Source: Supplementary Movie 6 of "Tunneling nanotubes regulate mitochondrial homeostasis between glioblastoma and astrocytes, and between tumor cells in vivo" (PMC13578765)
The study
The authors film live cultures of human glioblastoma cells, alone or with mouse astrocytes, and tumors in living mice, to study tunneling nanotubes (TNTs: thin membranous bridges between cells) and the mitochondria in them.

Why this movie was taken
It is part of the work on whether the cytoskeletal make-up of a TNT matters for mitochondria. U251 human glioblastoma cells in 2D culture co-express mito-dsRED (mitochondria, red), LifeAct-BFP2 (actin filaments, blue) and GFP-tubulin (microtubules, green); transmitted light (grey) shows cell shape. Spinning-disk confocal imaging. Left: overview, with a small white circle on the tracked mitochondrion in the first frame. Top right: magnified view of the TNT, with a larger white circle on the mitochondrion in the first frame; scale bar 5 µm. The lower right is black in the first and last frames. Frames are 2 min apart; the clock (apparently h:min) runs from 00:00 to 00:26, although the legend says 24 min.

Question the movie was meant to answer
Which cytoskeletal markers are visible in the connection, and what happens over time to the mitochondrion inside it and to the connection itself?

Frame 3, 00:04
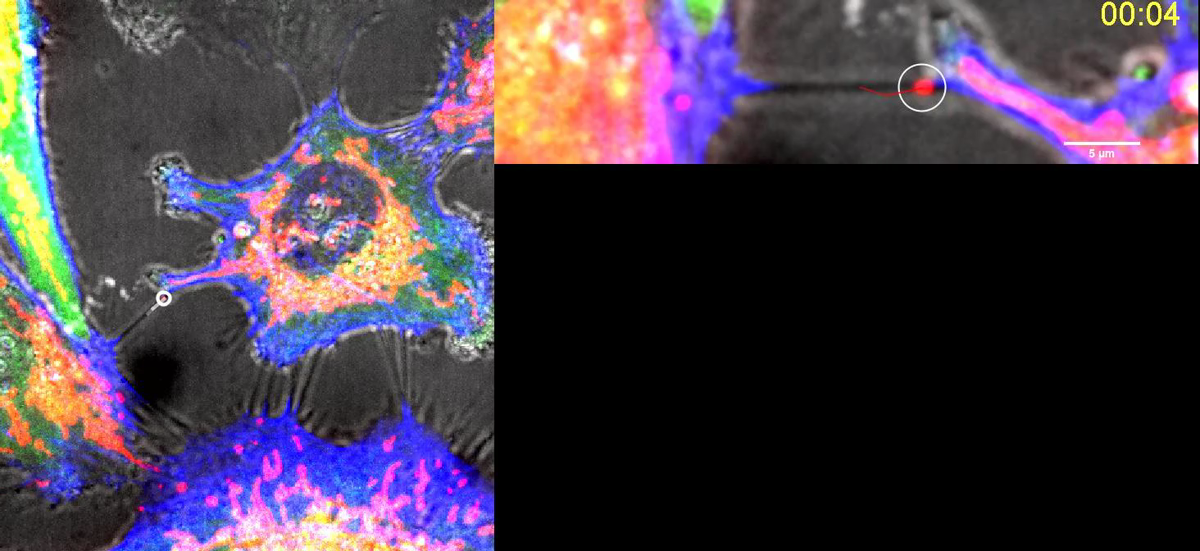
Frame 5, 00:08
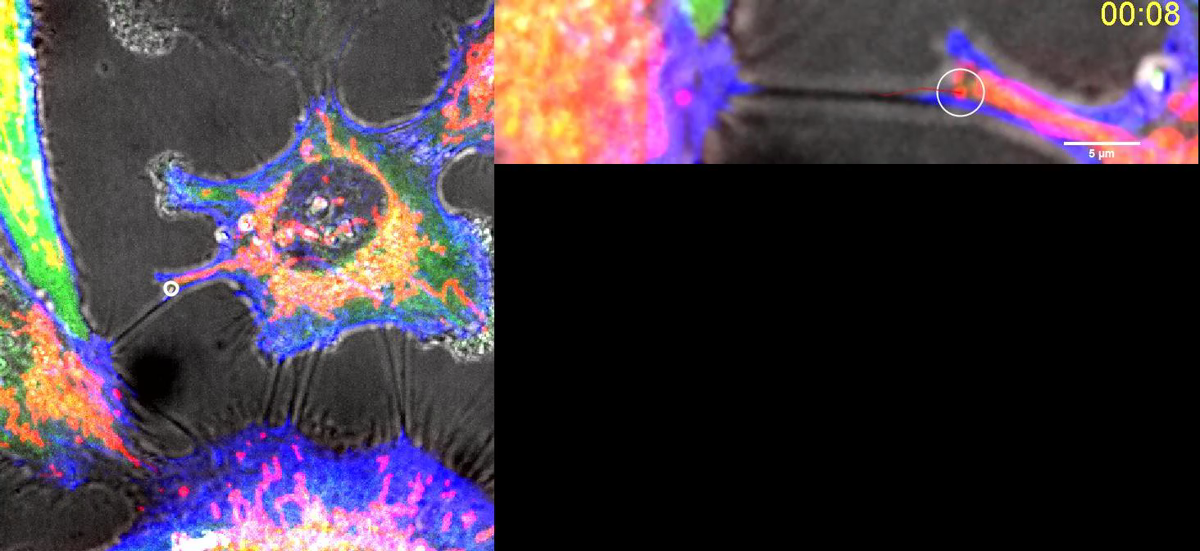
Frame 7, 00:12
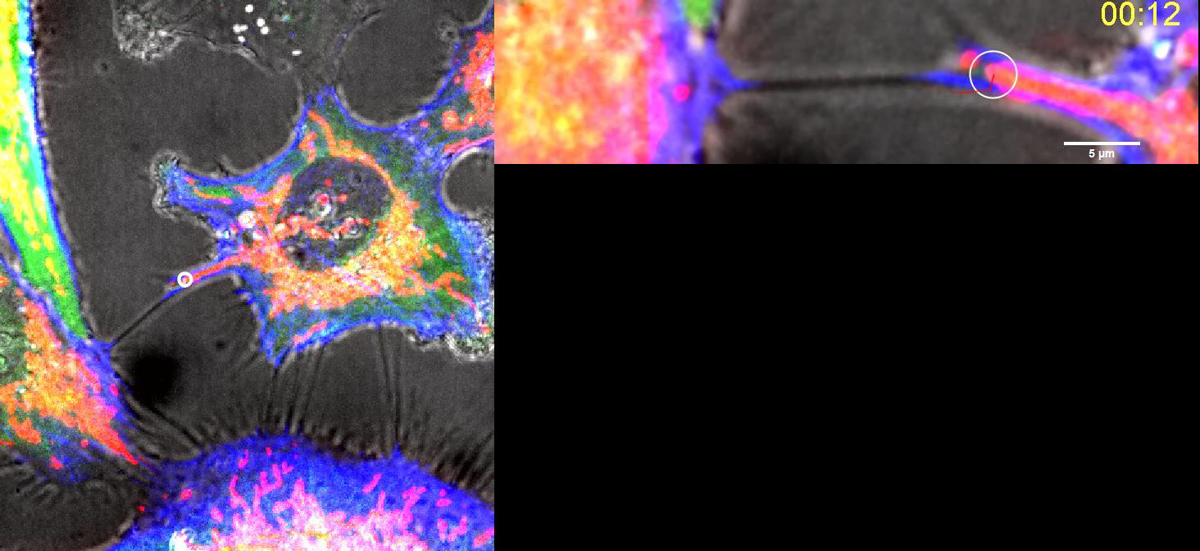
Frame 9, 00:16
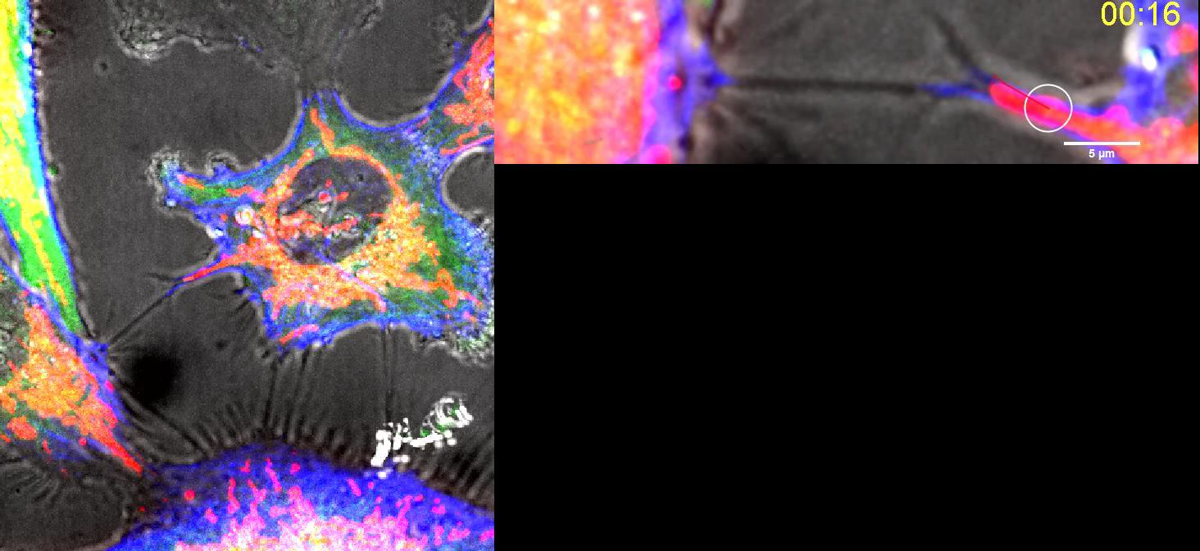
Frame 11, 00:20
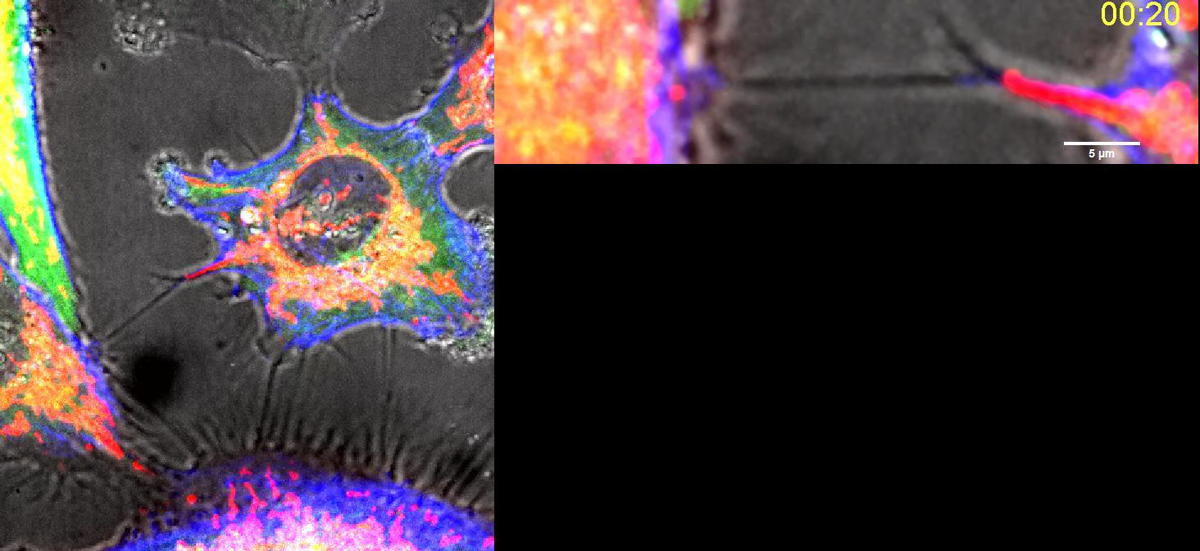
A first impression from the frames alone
A LifeAct segment re-forms behind the mitochondrion as it enters, lasts about 10 min, then disappears. Seen: LifeAct marks the neighbour's end of the bridge at 00:00, draws back by 00:04, then reappears at about 00:08 as a taper on the bridge side of the mitochondrion. It remains through 00:18 and is mostly gone at 00:20. Established: actin can assemble on mitochondria and push, anchor or cage them. Inference: the taper could be actin that pushes the organelle in, a plug that blocks its return (nothing re-enters the thin span), or only the actin core left as the wide protrusion narrows. Its late appearance suggests that 'actin-positive' is a phase of the bridge rather than a fixed type.

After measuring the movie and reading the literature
Bridge-mouth actin wedge: a withdrawing cell edge
In one filmed bridge, the blue actin wedge behind an arriving mitochondrion is the tip of the receiving cell's own edge, which creeps out about one micrometre and then withdraws as cell edges without cargo also do; nothing here shows that actin pushes or traps the mitochondrion.

The proposed meaning, actin that pushes or corks a mitochondrion, could not be tested: there are no raw channels, membrane marker or inhibitor, frames are 2 min apart, and there is one arrival. One added control also speaks against a fully general explanation and comes first: two comparable cones without cargo withdraw with no re-advance (0 of 2).

What is seen, in one bridge, is less than 're-forms' suggests. The neighbour's mouth always carries LifeAct, running without a gap into the lower edge of the cell's neck. Its tip withdrew about 3 µm by 00:04, crept back 0.7-1.4 µm by 00:08-00:12, paused, then withdrew. The mouth was blunt at 00:04 and tapered by 00:08, so its shape did change; afterwards the taper stayed alike to 00:14. The tip stood still at 00:08-00:12 while the tracked organelle moved inward, and no LifeAct was visible behind it in the thin span, which does not favour an actin tail.

The disappearance is not tied to cargo. Margins withdraw across the field, leaving fibres. Total blue excess falls 60%. By 00:20, 4 of 4 cargo-free cones or spikes are at 0.00-0.30 of their start and the donor's mouth at 0.35. Bleaching alone is excluded by steady cortex elsewhere; focus may contribute. Small re-advances also occur at two cargo-free sites, about 2 and 0.6 µm, but coincide with a field-wide flicker.

Other movies do not repeat the sequence. Movie 8's mouth widens after entry but stays wide, and the same cell's front advances above and below the bridge as well. In Movie 7 the mouth's LifeAct falls after the first arrival and does not rise with the second. Movie 10 seems to be the same bridge, viewed only.

In the passages read, the paper calls this its only U251 actin-based transfer and reports no mouth time course. Its figures could not be opened; peer-review pages 9 and 18 do not show this movie. The nearest published case is base-anchored actin that grows and retracts in tubes pulled from axons (PMC13578904), with actin near the nanotube base also known (PMC10711657).

I judge ordinary reshaping of a withdrawing edge most likely (about 75%). A brief cargo-linked extension remains possible (about 10%) on one small event.

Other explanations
1. Cargo-linked mouth extension (active or passive). For: timing; 0 of 2 like-for-like cargo-free cones re-advance; in Movie 8 the wide mouth moves from 655 to 602 px (frames 15-18). Against: in Movie 8 it persists, and the same cell's margins above and below the bridge advance too (673 to 657 and 718 to 631 px, frames 15-19); in Movie 7 mouth blue falls from 209 to 92 after the first arrival and does not rise with the second. About 13%.
2. Actin on the organelle pushing it in. For: trailing side; actin tails on mitochondria are known (PMC11076292). Against: no visible LifeAct behind it in the thin span (frames 1-3); the tip stays near 205 px in frames 5-7 while the tracked organelle moves inward. About 4%.
3. Plug blocking return. For: nothing re-enters. Against: no attempted return is seen, the mouth is actin-lined before arrival, and nothing re-enters after loss. Untestable here. About 3%.
4. Focus, bleaching or display alone. For: sharpness falls 4.97 to 3.55; frame flicker at f5-f6. Against: stable cortex and rising core; mouth reversal precedes the flicker. Focus may add to the late fade. About 5%.

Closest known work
Nearest: PMC13578904 (opened; PNAS 2026): LifeAct/actin signal enters membrane tubes pulled from axons from the base, decays towards the tip, and shows growth and retraction cycles; beads or needles, no organelle arrival. Same: base-anchored actin front that advances and withdraws. Left as new: only that one such excursion was seen at the mouth of a natural glioblastoma bridge near cargo entry (n = 1).
PMC10711657 (opened; EMBO J 2023): in control cells F-actin in nanotubes falls to background beyond 5 µm from the base; CK-666 makes it grow from the base. No mitochondrial arrival.
PMC11076292 (opened): actin clouds and comet tails on mitochondria in metaphase or nocodazole-treated cells; actin sits on the organelle, unlike here.
PMC3705140 (opening only): LifeAct in growth-cone collapse and retraction; a lead only.

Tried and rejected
Bleaching as sole cause. Drift as cause of the reversal. Summed blue in a fixed strip box only falls (465,700 to 8,600) and shows no rise at 00:08; it mixes in the upper arm, so it neither proves nor refutes the tip reversal. The overview 'neighbour mouth' box is near background (2.8 at start), rises 0.23 to 0.88 of start in f4-f6, then falls: same direction as the tip reversal, but it lies mostly off the cone, so not relied on. My first wording, that the cone simply moved, was too strong: frame 3 is blunter. Movie 8 mouth box rises 134 to 203 (frames 16-20), counted as a partial look-alike. Cone tips in frames 1-2 hit the search-window limit (395) and were not used; the lower-edge site is unusable before frame 4-5.

